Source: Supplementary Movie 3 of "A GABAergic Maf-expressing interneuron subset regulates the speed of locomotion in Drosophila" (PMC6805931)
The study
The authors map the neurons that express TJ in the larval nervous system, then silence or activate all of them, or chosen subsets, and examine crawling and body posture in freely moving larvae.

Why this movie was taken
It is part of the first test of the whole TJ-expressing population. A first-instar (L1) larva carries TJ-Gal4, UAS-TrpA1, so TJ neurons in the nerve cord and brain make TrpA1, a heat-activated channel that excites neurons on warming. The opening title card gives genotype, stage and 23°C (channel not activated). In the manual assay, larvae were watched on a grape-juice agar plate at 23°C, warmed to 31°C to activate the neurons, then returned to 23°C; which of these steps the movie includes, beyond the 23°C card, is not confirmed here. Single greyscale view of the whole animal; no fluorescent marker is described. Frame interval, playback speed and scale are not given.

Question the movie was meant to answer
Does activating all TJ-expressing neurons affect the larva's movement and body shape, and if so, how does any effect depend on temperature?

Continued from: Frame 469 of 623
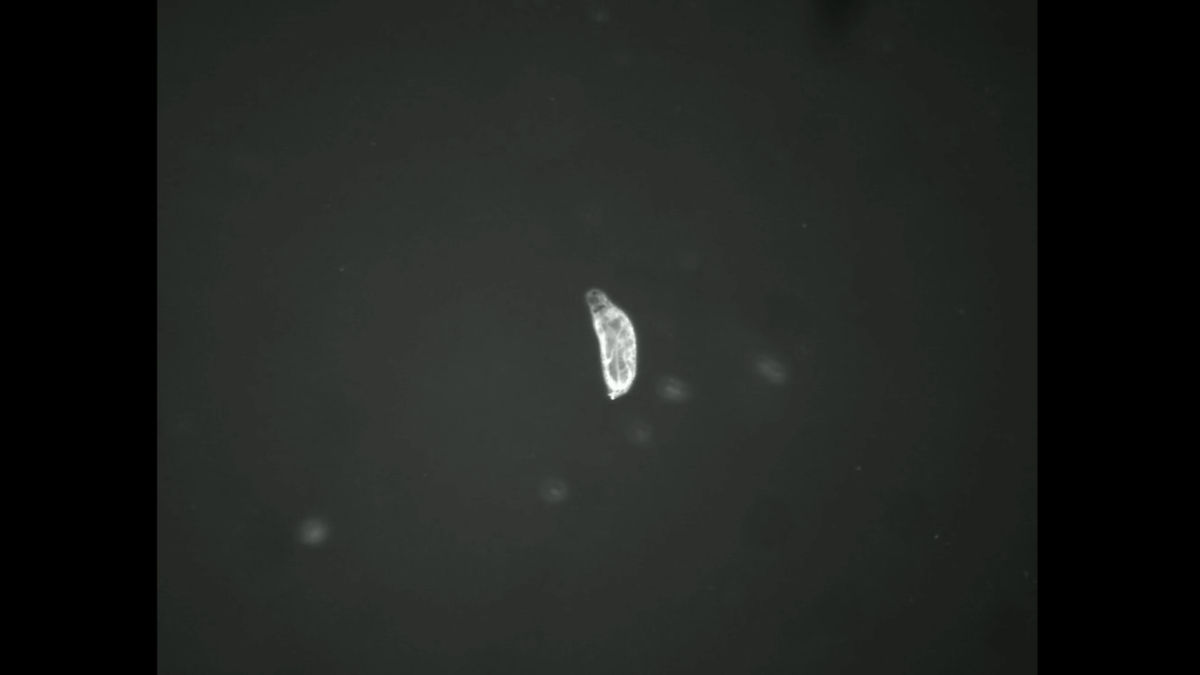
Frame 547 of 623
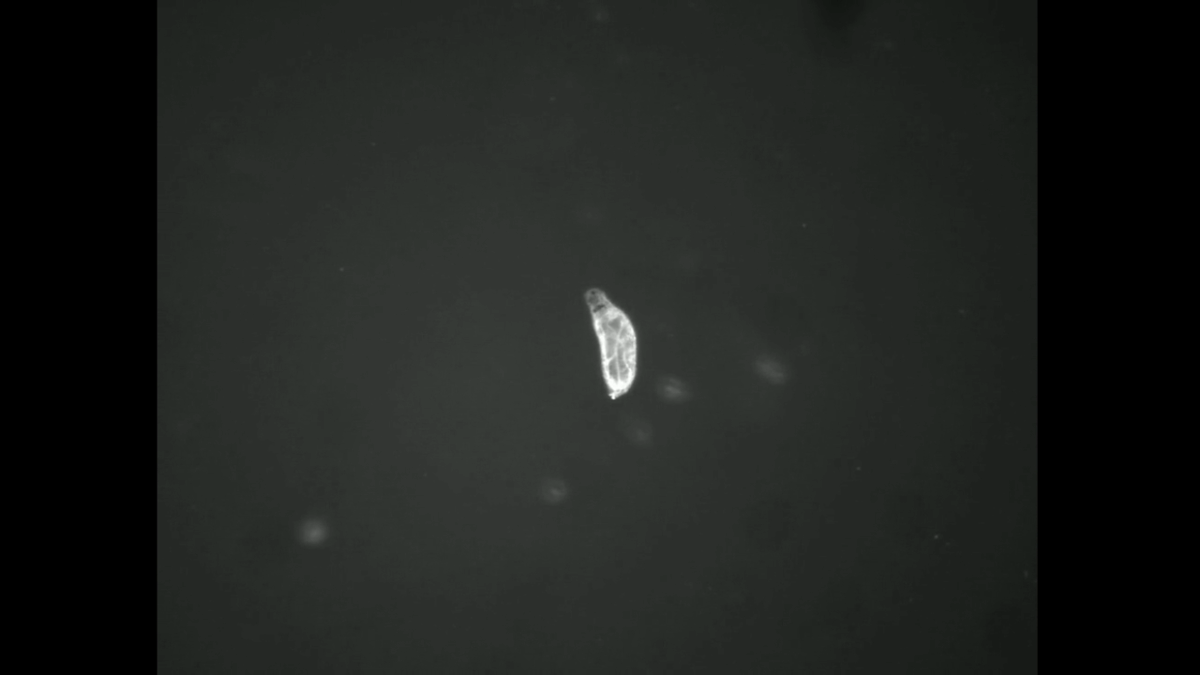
The larva remains immobilised at 31°C, with no visible crawling wave, head sweep or re-extension, but its tail end makes a small movement of its own. From about frame 497 the tip with the posterior spiracles draws in by about one percent of body length. It stays in for some 40 frames, then returns, while head and flanks keep their places. No contraction spreads forward from it, so, unlike a 23°C stride that begins at the tail, it starts no wave. The terminal muscles can probably still change their tension briefly while the trunk stays contracted, although passive pushing by the gut could look the same.

The posture has now lasted about 160 frames since it was first seen, roughly eight times the length of a 23°C stride if playback speed is the same, so the block shows no sign of fading while the warmth lasts. This persistence fits continuous TrpA1 drive holding TJ neurons active, and probably keeping many segments contracted together, rather than a brief startle or pause.

The tracheal branches also shift slightly inside the still outline. Nearby out-of-focus debris and the sharpness of the larva do not change, so this is probably real movement of gut or muscle, which would mean the larva is alive.

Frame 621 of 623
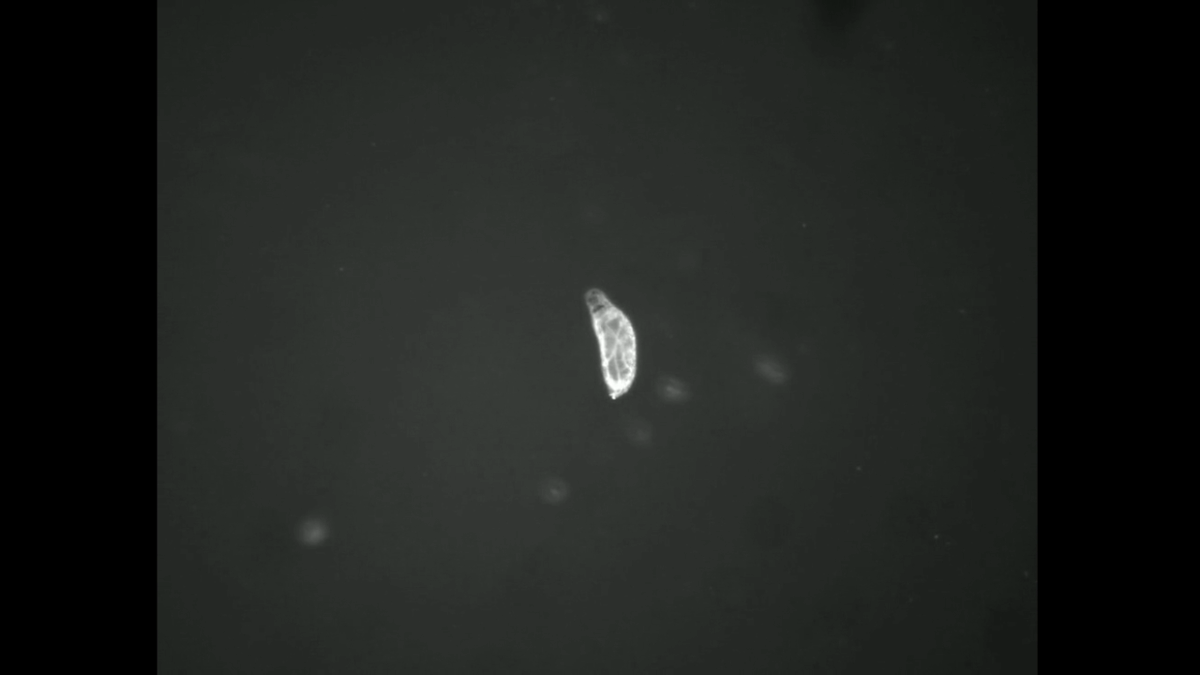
The larva stays immobilised in its shortened, one-sided posture to the end of the 31°C clip, so the block on crawling holds for as long as it is filmed. Head and tail keep their places, the flank stays bulged, and no segment visibly relaxes or starts a wave. The posture has now lasted about 230 frames, some eleven or twelve 23°C strides at equal playback speed. The tracheal branches keep shifting slightly inside the steady outline, probably because gut or other internal muscles still move, but nothing like a behaviour results.

Together the two clips show propulsion, steering and re-extension at 23°C, but a static, compact body at 31°C. This fits TrpA1-driven TJ neurons probably holding motor output on across many segments, directly or through interneurons, so that alternating contraction and relaxation fails.

With almost no frames left and no cooling step seen, reversibility is untested here. This movie has no warmed control, but control L1 larvae in the study's Movies 2 and 5 keep crawling at 31°C, so heat alone is an unlikely cause. Which TJ cells are responsible cannot be read from one animal with the whole population active.

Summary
Larval crawling depends on nerve-cord circuits that make body-wall segments contract and relax in turn, with muscle tone working against internal fluid pressure. At 23°C, where TrpA1 should be mostly closed, the larva crawled forward in regular strides about 20 frames apart, each covering roughly a fifth to a quarter of a body length (frames 73–299). It bent its head to one side as it stepped (frame 197), then turned onto a new course about twenty-five degrees from its trunk's earlier axis and straightened (frame 277) without breaking the rhythm. In a clearly seen stride the tail led, the body shortened by about 5–6%, both ends jumped forward and the body re-extended (frames 277–299). The image is then held until the 31°C card at frame 317. When a larva was next seen (frame 389), it was compact and bent, with one flank bulging and the narrow, probable head end angled from the trunk. It kept that posture and position until frame 621, with no visible wave, head sweep or re-extension. Only the tail tip drew in slightly and returned (about frames 497–540), and the tracheae shifted a little. Heat-opened TrpA1 probably drove TJ neurons continuously, keeping muscles in many segments contracted together so that no wave could pass. The cut hides the onset, and no cooling step was seen.

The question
The movie answers partly. In this genotype the 31°C larva neither crawls nor re-extends, and its body is shorter and bent (frames 389–621), whereas at 23°C it crawls, turns and strides (frames 73–299). End to end it measures about a quarter less than in frame 197 and its trunk is about a fifth wider than during straight crawling, if scale and animal are the same; the surrounding field differs. The effect therefore goes with temperature and lasts throughout the warm clip. The movie does not show a threshold, the onset or recovery on cooling. It has no warmed control, but control L1 larvae in the study's Movies 2 and 5 crawl at 31°C, so heat alone is unlikely to explain the block. One posture cannot prove tonic contraction or identify the TJ cells responsible. In Movie 4, a larva with only nerve-cord TJ neurons activated is also still at 31°C, so brain TJ neurons may not be needed. In Movie 6, a larva with only TJ motor neurons targeted still travels, which points towards interneurons, though expression could differ.

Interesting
First, the warmed body is asymmetric (frames 389–621), although the driver should activate both sides. Ventral muscles may be contracting more than dorsal ones in a rolled larva, or the left-right balance may have failed. The larva in Movie 4 is nearly straight when immobile, so the bend may not be a necessary part of the block. I am unsure which. Filming many larvae with marked dorsal and ventral surfaces, or imaging muscle calcium, would separate these.

Second, the probable head end stays narrow and protruding while the trunk is compact. Anterior segments may be less strongly contracted, or trunk contraction may push fluid forward. The head also stays narrow in Movie 4, so this does not seem to need brain TJ activation. Confidence is low; measuring segment lengths or muscle calcium along the body would test it.

Third, the larva is not wholly still when crawling stops. The tail tip with the posterior spiracles draws in by about one percent of body length and returns (about frames 497–540), and the tracheal pattern shifts between frames 391 and 621. Nearby debris and the sharpness of the larva stay steady, so focus is an unlikely cause. Gut, terminal or other internal muscles may still move, which would also argue that the larva is alive. Confidence is moderate that the movement is real and low about which muscles cause it. Higher-magnification imaging of the gut, heart and tail, followed by cooling, would test it.

